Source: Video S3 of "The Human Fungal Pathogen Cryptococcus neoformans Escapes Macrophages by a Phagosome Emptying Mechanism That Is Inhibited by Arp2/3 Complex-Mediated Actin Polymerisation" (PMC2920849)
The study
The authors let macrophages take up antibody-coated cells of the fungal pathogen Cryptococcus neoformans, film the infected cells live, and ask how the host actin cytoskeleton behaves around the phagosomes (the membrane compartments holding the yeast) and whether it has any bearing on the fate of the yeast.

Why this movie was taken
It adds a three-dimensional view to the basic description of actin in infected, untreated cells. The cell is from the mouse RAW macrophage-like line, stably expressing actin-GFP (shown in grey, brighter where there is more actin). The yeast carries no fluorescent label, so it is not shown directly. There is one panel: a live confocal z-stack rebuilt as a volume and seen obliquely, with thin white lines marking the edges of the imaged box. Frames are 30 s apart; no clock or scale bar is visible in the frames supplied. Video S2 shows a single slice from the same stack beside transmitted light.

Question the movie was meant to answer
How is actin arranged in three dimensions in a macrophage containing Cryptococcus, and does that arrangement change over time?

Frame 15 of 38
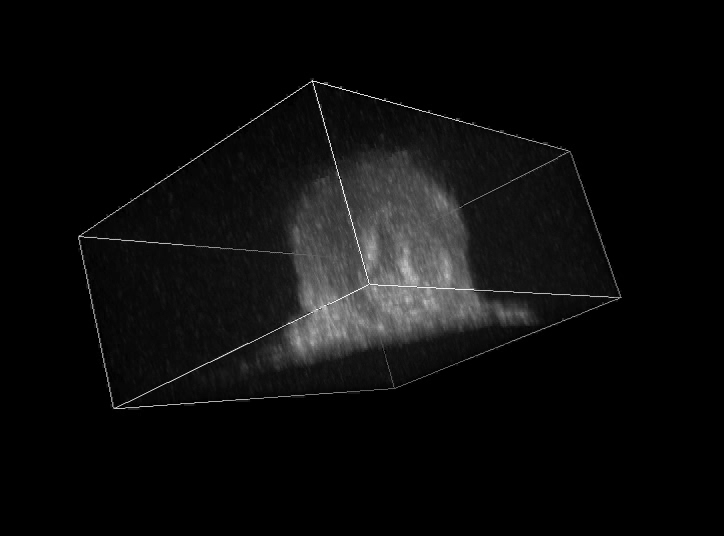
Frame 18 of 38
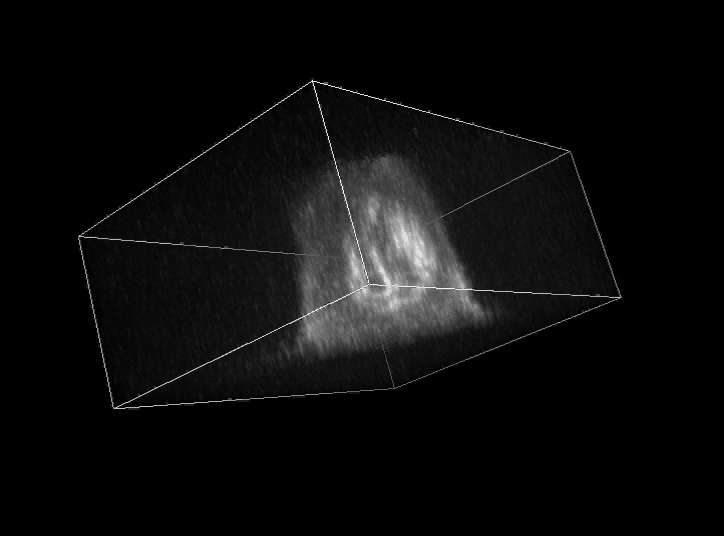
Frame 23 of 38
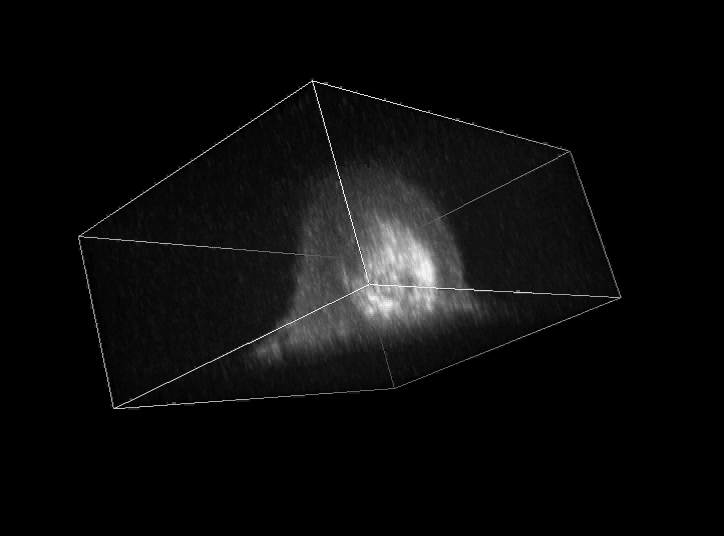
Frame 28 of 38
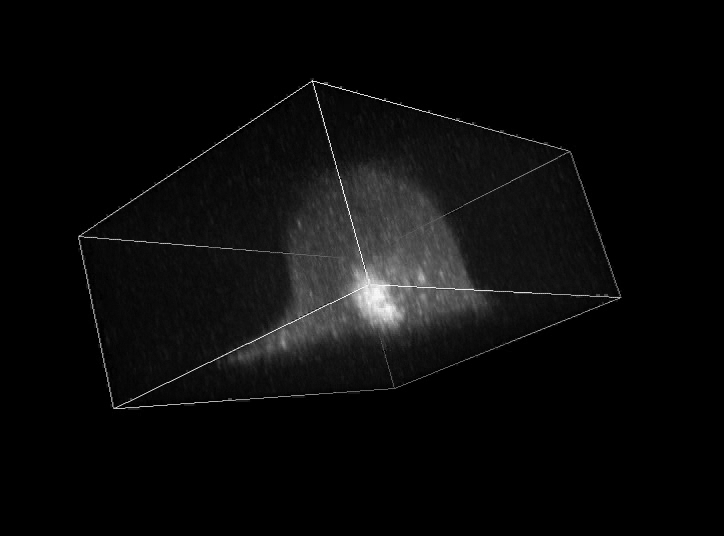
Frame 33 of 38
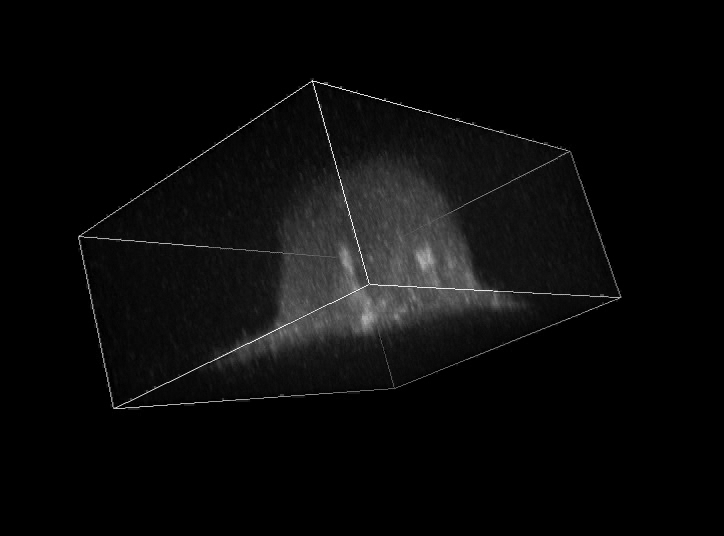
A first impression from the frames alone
The same side of the phagosome seems to refire about every three frames. The frames show dense actin returning to the lamella-facing side near frames 18, 20-21, 23, 26-27, 29, 32 and 34. It is weaker or dominated by the base or foot-facing side near 24-25, 28 and 31. Transient actin 'flashes' on phagosomes are known from other work, but they are usually described as whole-compartment events. Here one side recurs at roughly 1-1.5 min, which suggests a local excitable oscillator (nucleation, then inhibition and recovery) rather than random patches. The rhythm is an inference: the interval is only 2-3 samples, so aliasing of a faster cycle is possible.

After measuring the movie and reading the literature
Actin keeps returning, but not to a beat
In one filmed macrophage, actin returned six times to the same side of the compartment holding the yeast, but the spacing of about three frames is what irregular patches would also give at this frame rate, and the authors already describe actin moving around the compartment in waves.

What could not be tested comes first: one cell, one flash, 30 s frames, no original stack and no second cell measured. The central test, memory at three frames beyond shuffled data, came out against the claim.

A macrophage that has swallowed Cryptococcus can wrap the yeast compartment in a transient actin cage. The first reader saw actin return to one side about every three frames and proposed a local oscillator.

The returns are mostly there. Six of seven claimed events on the lamella side are local peaks, and three of three claimed lows are dips. Frame 18 is not a peak, 34 is weak and the dip between 21 and 23 is shallow. The duplicated frame 5 is outside the window.

The clock is not shown. Lag-3 autocorrelation lies between -0.12 and +0.12 (p 0.16-0.53), while the test finds a synthetic rhythm in 78% of trials. Random series peak every 2.9 frames on average, and 63% of them give at least five peaks spaced 2-4 frames apart. The left and base of the cage also recur. One measure leans the other way: the right-side share has a best lag-3 p of 0.026, which does not survive testing several lags.

Video S2 is a slice of the same stack in which the compartment can be tracked and unwrapped. None of eight sectors has a three-frame rhythm. The pattern does keep some memory for one frame (0.092 against a shuffle limit of 0.064) but none detectable at two or three. From frames 21 to 30 the bright centroid runs counter-clockwise three times. The directional contrast gives p 0.003-0.018, but other versions of the test reach only 0.03-0.34, the run reverses at 16-18, and I chose the test after seeing the pattern. This is a lead from one cell. The human cell in S4 shows shifting patches without an evident rhythm, by eye only.

The paper already says actin appears at multiple sites and moves in waves or ruffles. Figure 1E shows this same cell with the bright side changing, and Figure S1 includes one-sided flashes. Actin cycling around Plasmodium and oscillating actin rings in spreading macrophages are related.

Verdict: recurrence seen in one cell; rhythm unsupported; mechanism untested; moving actin already reported. A repeated one-way sweep remains possible, at about 20%, and needs imaging every 2-5 s in several cells.

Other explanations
Probabilities below, with the 65% above, sum to 100%.
1. Repeated one-way sweep, about 20%. FOR: three counter-clockwise runs in S2, one cell: 253,306,378,408 degrees (frames 21-24), 231,290,366 (25-27), 252,338,405 (28-30); directional lag-1 contrast p 0.003-0.018 in 15 of 15 overlapping settings. AGAINST: chosen after seeing the data; the reverse occurs in 16-18; simple fraction of counter-clockwise steps p 0.007-0.34; +50 degree lag-1 correlation alone p 0.028-0.108; centroid lag-3 p 0.09-0.27; same-place lag-3 p 0.28-0.52; no second cell measured; 30 s sampling can alias direction.
2. Fixed local excitable oscillator (first reader), about 7%. FOR: intervals 2,3,3,3,2. AGAINST: no lag-3 memory beyond shuffle; such intervals are common by chance.
3. Faster fixed-site rhythm aliased by 30 s sampling, about 5%. Cannot be tested here.
4. Movement or rendering artefact, about 3%. FOR: drifting cell, projection overlap. AGAINST: similar irregular patches on a tracked ring in a single slice, S2.

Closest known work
Nearest: PMC2920849, the source (opened). Same cell; waves or ruffles at multiple sites and repeated flashes reported. Left as new: only a possible preferred sweep direction in one cell.
PMC3253080 (opened in passages): cycles of actin polymerisation and depolymerisation around Plasmodium in hepatocytes; same kind of cycling, different host and vacuole; no sector analysis in the passages read. It cites Yam and Theriot 2004 (repeated actin cycles on epithelial phagosomes), which I did not open.
PMC12111861 (review, passages): actin rings oscillating with a 166 s period in macrophages spreading in frustrated phagocytosis; plasma membrane, not a closed phagosome.
PMC5900056 (opened; keyword search for flash, actin coat, wave, transient gave no match).
PMC11378572, PMC11076292: abstracts only; actin waves on mast-cell cortex and on mitochondria.

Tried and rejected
S3 boxes in a check lay right of the bright patches (the supplied stills are margin-cropped); replaced in a check. S2-S3 time alignment by brightness was inconclusive. Needed but not run: directional and rhythm tests on S4; phase comparison of S2 with S3; original-stack sphere unwrapping and 2-5 s imaging (not available). Literature searches surfaced no sector-level rhythm on phagosomes in titles or openings.

